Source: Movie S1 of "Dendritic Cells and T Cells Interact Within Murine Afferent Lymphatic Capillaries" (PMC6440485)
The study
The authors use intravital microscopy of the ear skin of living mice to follow dendritic cells (DCs) and T cells in lymphatic capillaries during inflammation.

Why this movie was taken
It is part of the basic description of DC behaviour in these vessels. The mouse is a VE-cadherin-Cre×RFP bone marrow chimera, reconstituted with CD11c-YFP marrow. Red marks vessels, both blood and lymphatic; the frame label says only "Vessels". Yellow, which can look green to yellow on screen, marks endogenous YFP+ DCs. White lines are tracks of selected DCs. The movie caption calls the skin contact-hypersensitivity-inflamed; the main text says the chimeras received intradermal LPS and topical imiquimod, so the exact stimulus is unsure. A title card comes first, then a single narrow panel made from 3D reconstructions of Z-stacks. Frames are 30 s apart, played at 10 frames/s (300× accelerated). A clock (h:mm:ss) is printed and reads 0:47:00 in the last usable frame. Scale bar 30 µm.

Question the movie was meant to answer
How do individual DCs behave over time within lymphatic capillaries, and do they differ from one another?

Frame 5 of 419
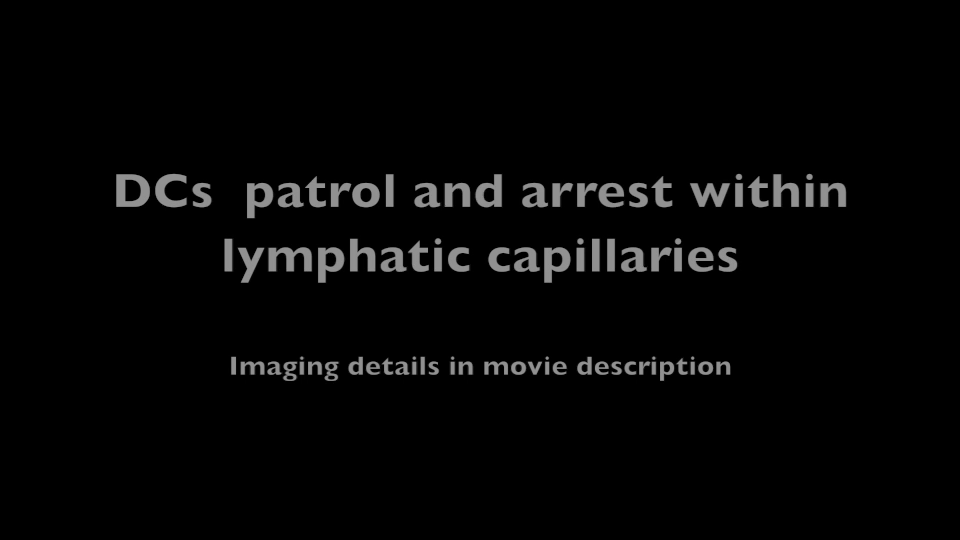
Dendritic cells (DCs) in inflamed ear skin carry antigen to the draining lymph node through lymphatic vessels, and this movie is about the first stretch of that route. From other work, maturing DCs upregulate CCR7, follow CCL21 made by lymphatic endothelium, and squeeze through flap-like gaps between the oak-leaf-shaped endothelial cells of the blind-ended capillaries. Inside, flow is slow, so DCs are thought to crawl actively along the endothelium, using CCL21 and, in inflammation, ICAM-1 and ROCK-driven contraction, until they reach collecting vessels where lymph carries them passively.

In this chimera, VE-cadherin-Cre-driven RFP marks endothelium of both blood and lymphatic vessels, so a lymphatic capillary must be recognised by its shape, typically wide, irregular and blunt-ended. CD11c-YFP marks the marrow-derived DCs, although some macrophages can also express CD11c. Tracking individual cells will test whether they all advance alike or differ in speed, direction and pausing.

No tissue is visible yet: this frame is a title card, so the state of vessels and cells cannot be judged. Its wording, that DCs "patrol and arrest", is the authors' conclusion, which predicts motile, possibly back-and-forth cells alongside stationary ones; the coming frames must show whether that holds.

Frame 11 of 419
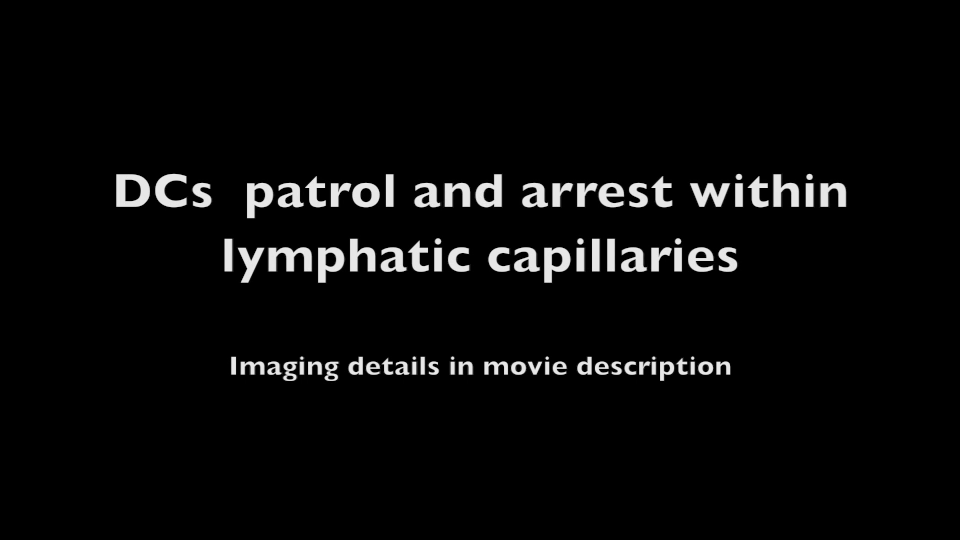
The DCs and the lymphatic vessel are still out of view: the title card persists and only its lettering brightens, so nothing about cell movement, arrest or vessel state can be read from this interval, and no biological time has been recorded.

What the title does set up is a test between two behaviours. A patrolling DC should keep a polarised, elongated body and change position along the endothelium from one 30 s time point to the next, possibly reversing. An arrested DC should hold its place for many time points, and may still extend and retract dendrites there. If cells of both kinds share one capillary segment, a difference in lymph flow alone would be an unlikely explanation, and local adhesion, chemokine cues or the maturation state of each cell would become better guesses.

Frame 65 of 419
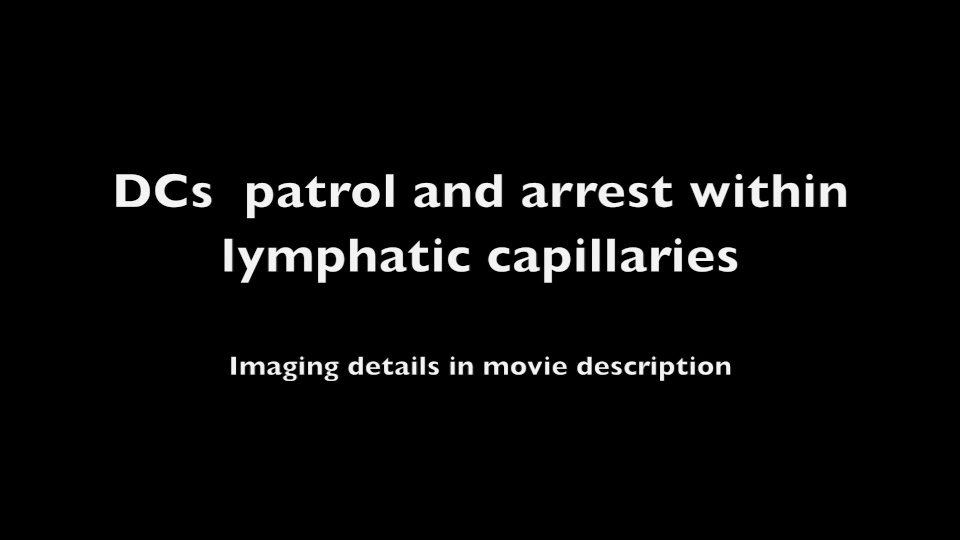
The DCs and the capillary endothelium have still not appeared: the title card holds throughout this interval, so it adds no evidence about crawling, arrest or vessel state, and none of the tissue's recorded 47 minutes has been shown yet.

One point about sampling will matter once cells appear. In other work, DCs inside initial lymphatic capillaries crawl at about 6-8 µm/min, often changing direction, while lymph there has been estimated at up to 200-300 µm/min (PMC6426755). A crawling cell should therefore shift by about 3-4 µm on average between 30 s time points, well under its own length, and could be followed reliably. A cell swept along by lymph would probably jump much farther or vanish between time points. Step size should help separate active migration from passive transport, while a cell that merely pauses can be called arrested only if it holds its place over many time points.

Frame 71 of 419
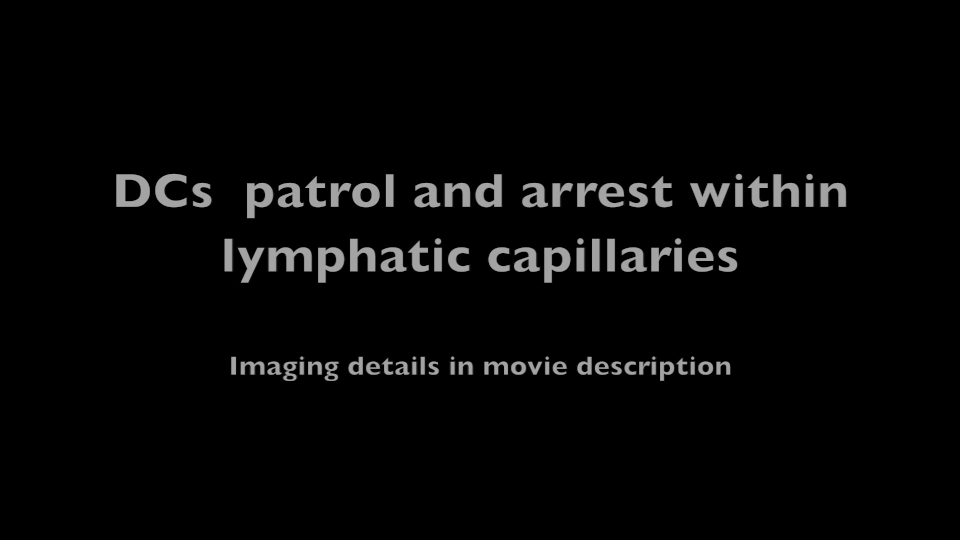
The DCs and lymphatic endothelium remain unseen: the title card is only fading out, so this interval records no tissue time and neither supports nor weakens the claim that DCs patrol and arrest.

When the tissue appears, the first thing to settle is which YFP-positive cells are truly inside the lumen. Inflamed dermis also holds many interstitial DCs, and one lying against the outside of a capillary could look intraluminal in a projected 3D reconstruction. A cell inside should stay within the RFP-marked walls and, if it crawls, follow the vessel's axis and bends, whereas an interstitial cell is free to cross the outline. A stationary cell is harder to place, because a resident DC or CD11c-positive macrophage just outside the wall could pass for an arrested intralymphatic DC.

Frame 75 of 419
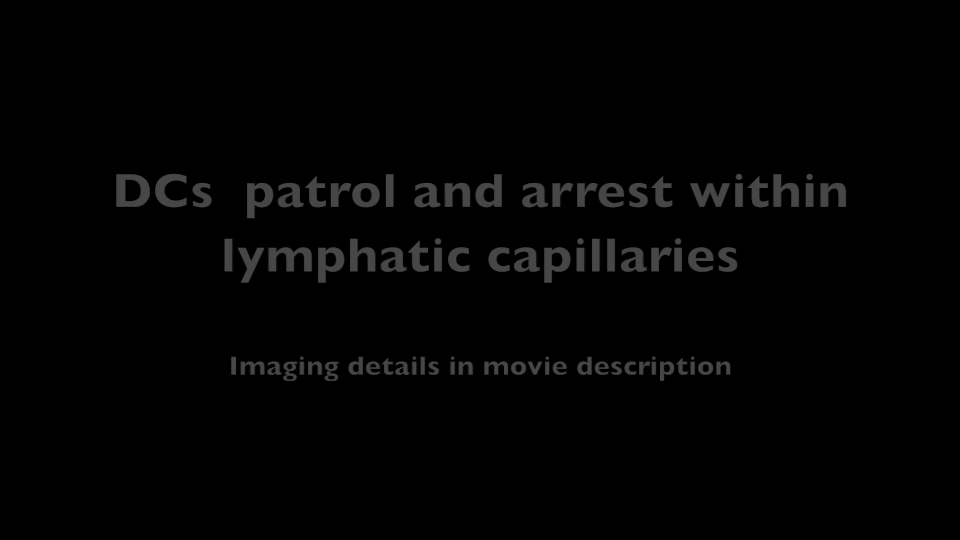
The DCs and capillary endothelium are still out of view while the title card fades further, so the tissue's behaviour remains unknown and there is still no evidence for patrolling or arrest.

The chimera itself affects how the coming cells should be read. In other work, VE-cadherin-Cre is also active in the embryonic endothelium that gives rise to blood stem cells, so many leukocytes in an unreconstituted reporter mouse can carry RFP. Replacing the marrow with CD11c-YFP marrow should largely confine RFP to the endothelium and give the incoming DCs a separate label. Some radioresistant host cells, notably Langerhans cells, probably persist in the skin without YFP. A lumen that looks empty could therefore still hold unlabelled migrating cells, and the tracks will describe only marrow-derived, CD11c-expressing cells.

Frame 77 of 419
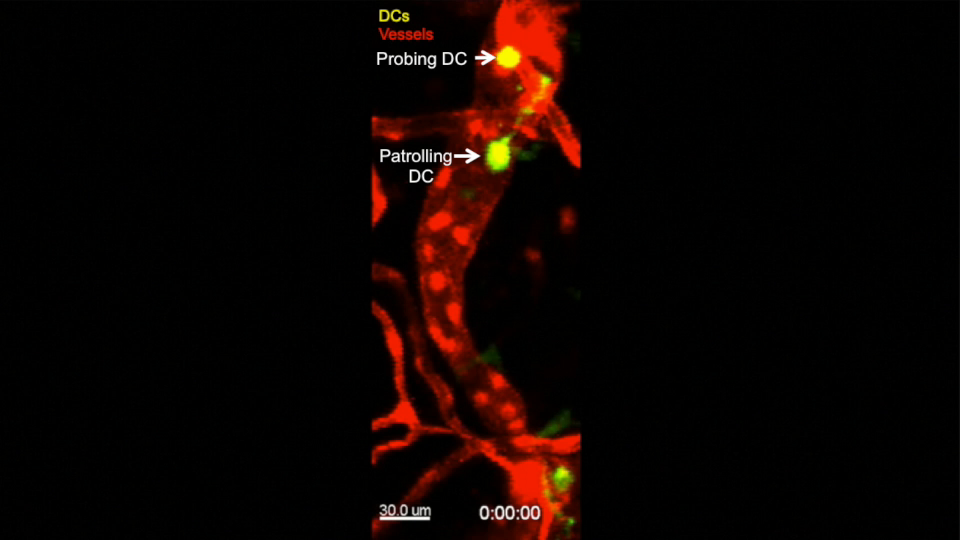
The tissue is now visible at 0:00:00: a lymphatic capillary runs through the inflamed dermis with two marked DCs about 60 µm apart. The lymphatic is probably the wide, dim tube, roughly 25-45 µm across, because its thin endothelium is spread around a large lumen. Its scattered RFP-bright spots are likely endothelial nuclei, where the cells are thickest. The narrow, brighter vessels crossing and flanking it look like blood vessels.

The "patrolling" DC sends a tapered process toward the blood vessel crossing the lymphatic, which suggests polarity but not direction of travel, since the process could be a leading protrusion or a trailing tail. Fainter YFP fragments nearby may belong to another cell. The "probing" DC is compact and round, with no dendrites resolved in its saturated signal. Both overlap the vessel, but this single projection cannot prove they are inside it. Weaker YFP-positive cells beyond its walls are probably interstitial. The labels are the authors' conclusions; movement remains to be shown.

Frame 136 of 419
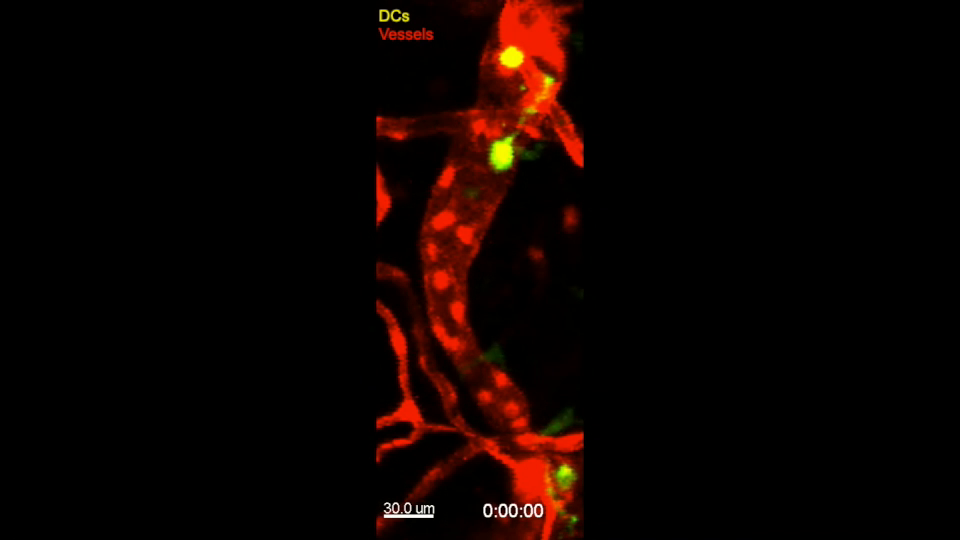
The DCs and the lymphatic capillary have not changed, because no tissue time has passed: the clock still reads 0:00:00 and this is the first time point held for labelling. Vessels and cells shift together by the same small amount, which is a displacement of the whole panel and not crawling, so neither DC can yet be called motile or arrested.

The held view does sharpen one question. The patrolling DC's tapered process lines up with a broken string of YFP signal reaching toward the bright blood vessel beside the lymphatic. This could be one long, thin dendrite or tail, or the processes of a separate, probably perivascular, cell overlapping in projection. If the string shortens or follows when the DC moves, it belongs to that cell; if it stays put, it is more likely a neighbour's.

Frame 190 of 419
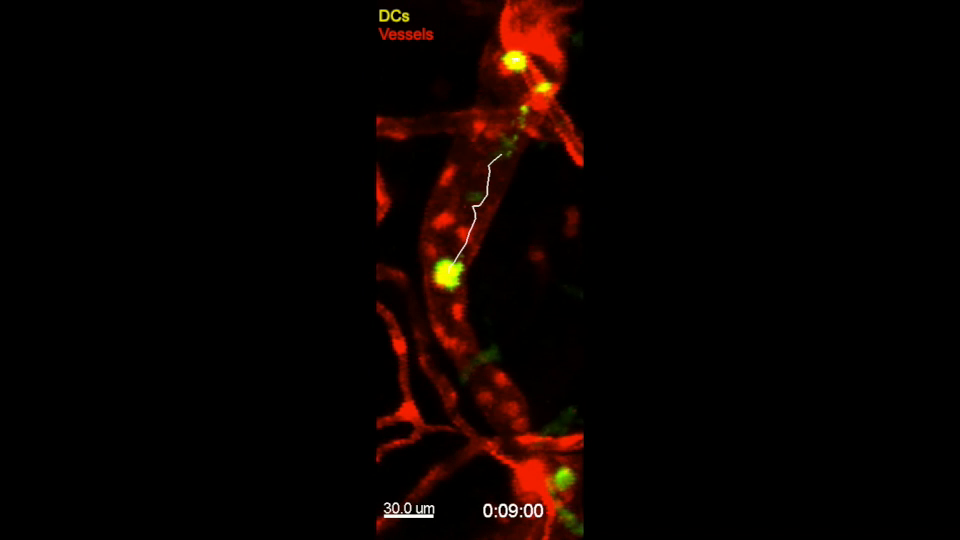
The patrolling DC is migrating along the lymphatic capillary, while the probing DC about 60 µm away stays almost in place. Over 9 min the patrolling cell covers roughly 80 µm net (about 9 µm/min), without reversing. Its path follows the tube's bend and stays within the walls, which supports an intraluminal position. Average steps of 4-5 µm per 30 s, well under its body length, with a brief sidestep midway, fit actomyosin-driven crawling guided by CCL21 or adhesion. The speed is slightly above the 6-8 µm/min reported for DCs in such capillaries and far below that estimated for lymph (PMC6426755), so free drift is unlikely, although slow rolling is not excluded.

The cell moves away from the blood vessel its process pointed toward, so that process was probably a trailing tail; it is no longer seen once the cell advances. Most of the YFP string stays behind, making a separate perivascular cell likely, although shed fragments are possible.

One cell moving while the other holds suggests local differences in adhesion or cell state, if both are inside.

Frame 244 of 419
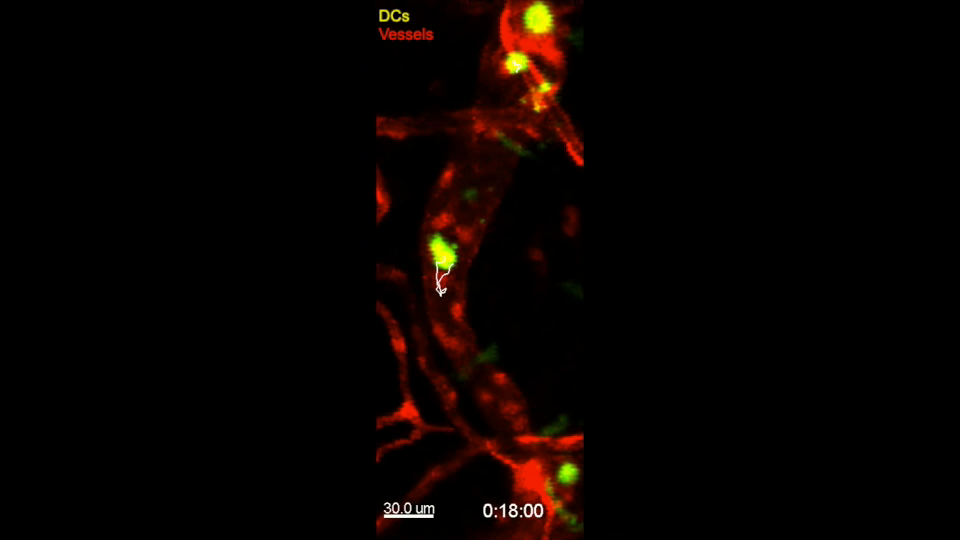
The patrolling DC now stops and turns back, the first direct evidence in this movie for patrolling. It advances about 12 µm more by 0:10:30, lingers around one spot until roughly 0:13:30, then retraces its path inside the lymphatic walls, ending about 25 µm behind its farthest point. The return is fastest between 0:15:00 and 0:16:30, at about 9 µm/min, as the cell becomes elongated with an irregular edge. This fits a DC losing its front, probing locally and repolarising its actomyosin. Steady one-way lymph flow cannot explain the return, although oscillating flow is not excluded; in other work DCs in these capillaries also change direction frequently (PMC6426755). Guidance along this segment is probably weak or patchy.

The probing DC is tethered but not motionless: it edges about 7 µm along by 0:15:30 and springs back most of that way by 0:17:30.

Another large YFP-positive cell migrates into view beyond it from about 0:11:00, its leading edge advancing roughly 13 µm between 0:12:00 and 0:16:00 before it settles. A DC may therefore switch from moving to holding, though this cell's position relative to the lumen is unclear. The YFP string breaks up and gathers toward the blood vessel, strengthening the case for a separate cell.

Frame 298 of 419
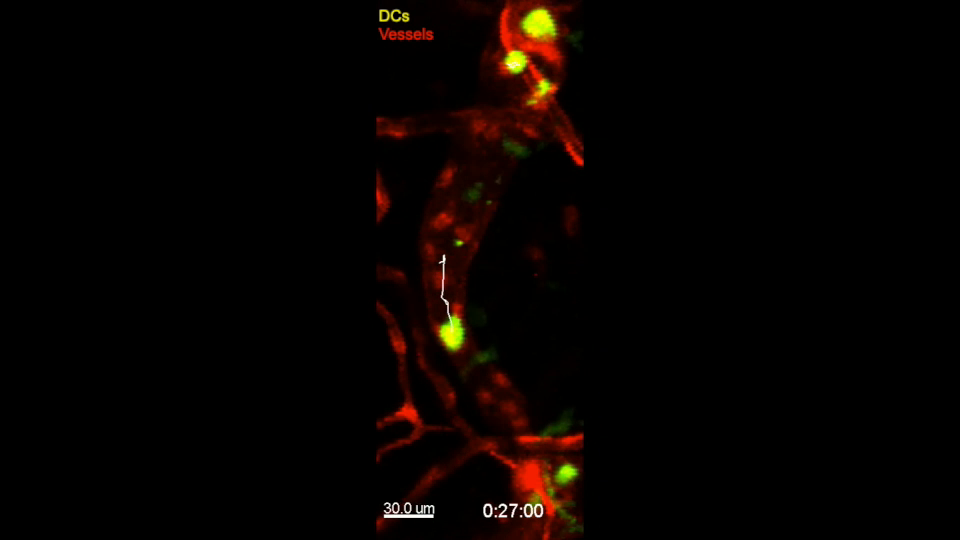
The patrolling DC reverses a second time and heads back along the lymphatic in its original direction, so it is shuttling within one segment. It has turned by 0:19:00 and covers about 50 µm net in 9 min, in bouts: about 4 µm/min until 0:20:30, a surge of about 11 µm/min to 0:22:00, almost no net movement from 0:22:30 to 0:24:00, then another 20 µm. It pauses within several micrometres of its earlier turning point, but this time goes on past it. Repeated slowing here, beside an RFP-bright endothelial spot, hints at a local adhesive or chemokine-rich patch, though two visits could be coincidence. The cell shifts between elongated and rounded shapes, consistent with cycles of polarisation and repolarisation.

As it leaves, the DC probably sheds a fragment: a small YFP bud stands on its trailing side at 0:20:00, is separate by 0:20:30 and then stays behind within the vessel outline. Release during tail retraction is a likely cause. The fragment's staying put suggests that it sticks to the endothelium or that flow here is very slow.

The probing DC still holds its place, now for 27 min under whatever flow this segment carries, which favours sustained adhesion if it is intraluminal.

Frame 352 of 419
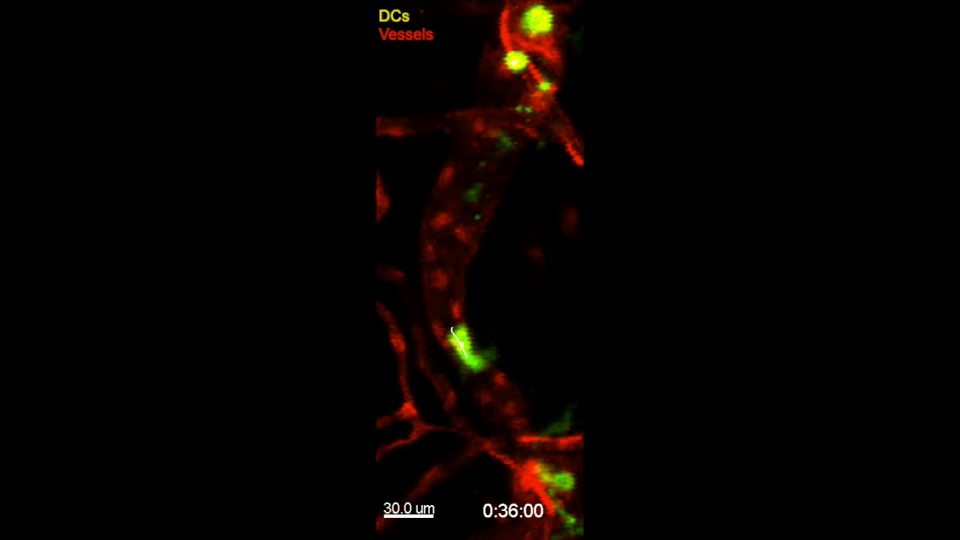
The patrolling DC advances another 15 µm or so along the lymphatic by 0:30:00 (about 5 µm/min), then stalls for 6 min with little net gain. It is paused, not inert: between 0:31:00 and 0:32:30 it stretches backward and its whole body retreats about 8 µm, before regaining that ground by 0:34:00. Meanwhile its forward end broadens, hooks toward the wall, tapers and hooks again, as if the cell is sampling the wall and a new front at the opposite pole briefly competes with the old one. The stall is at the narrowest part of the segment, about 20 µm across against 35 µm or more farther back, and beside a dim YFP-positive cell at the vessel margin that was there beforehand. Narrowing, contact with that cell or a chemokine patch could each hold it, and overlap in projection could mimic contact.

The shed YFP fragment leaves its resting place after 0:30:30 and travels about 15 µm back, away from the DC, by 0:34:00, then dims abruptly. Slow backward lymph movement, transport by an unlabelled cell or uptake and breakdown are possible.

The probing DC remains in place at 36 min. Sustained arrest and a pause within patrolling thus occur in the same vessel, suggesting that the two behaviours may be interchangeable states, not fixed cell types.

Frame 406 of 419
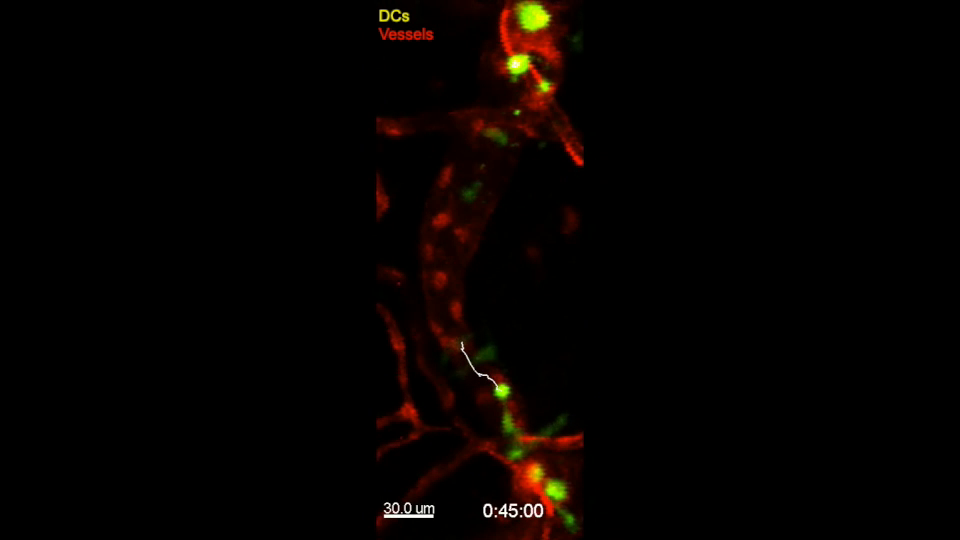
The patrolling DC ends its stall and heads on in its original direction by stretching: the front extends first and the rear follows more slowly. Between 0:37:30 and 0:39:00 a dimmer process reaches roughly 25 µm farther along the lymphatic. By 0:45:00 the bright, rounded rear has moved about 40 µm, creeping around 0:40:30-0:42:00, while the tip reaches the crossing blood vessel and the cell spans roughly 45 µm with a thin, beaded waist.

The bulb may hold the nucleus, the stiffest part, lagging through a narrow stretch. Alternatively, strong rear adhesion could anchor the cell while the front pulls or lymph flow draws it out. At the crossing, the process could pass over or under the blood vessel. The farthest fragment appears only from about 0:43:00, where a dim oblique cell also ends, so it may be the DC's own tip or part of that cell.

The dim cell at the vessel margin stays behind, so any contact with it was temporary. The probing DC remains within a few micrometres of its place at 45 min, sharpening the contrast between the two behaviours.

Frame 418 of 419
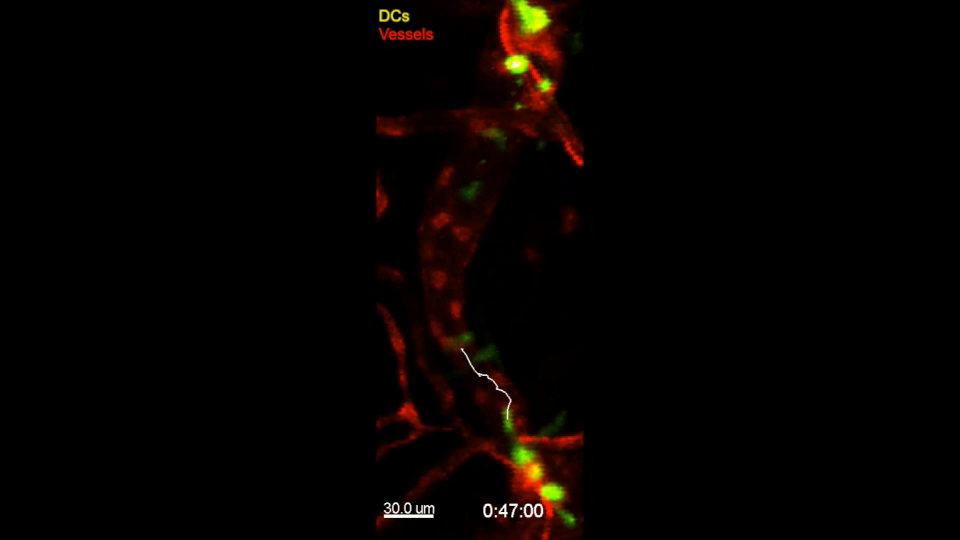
The patrolling DC now completes its stretch-and-pull step: its rounded rear empties through the thin waist into the front. The rear bulb hardly moves by 0:45:30, then shrinks and slides about 15-20 µm forward by 0:47:00. The front at the blood-vessel crossing swells and its YFP signal rises more than fourfold, but it shifts only about 4 µm. This reciprocal change makes the front fragment probably part of the same cell, answering my earlier doubt. It fits a firmly held front with actomyosin contraction at the rear driving cytoplasm, and perhaps the nucleus, through a tight spot. Flow alone explains this less well, although neither nucleus nor myosin is labelled.

The probing DC still holds its place at 47 min, while its large neighbour turns from round to angular and, by 0:47:00, sends a broad process back toward where it entered. Its body has not left, but it may be repolarising, so staying put need not mean inactivity. The movie thus supports distinct individual behaviours, shuttling with pauses versus sustained holding, but with so few cells it cannot show their cause.

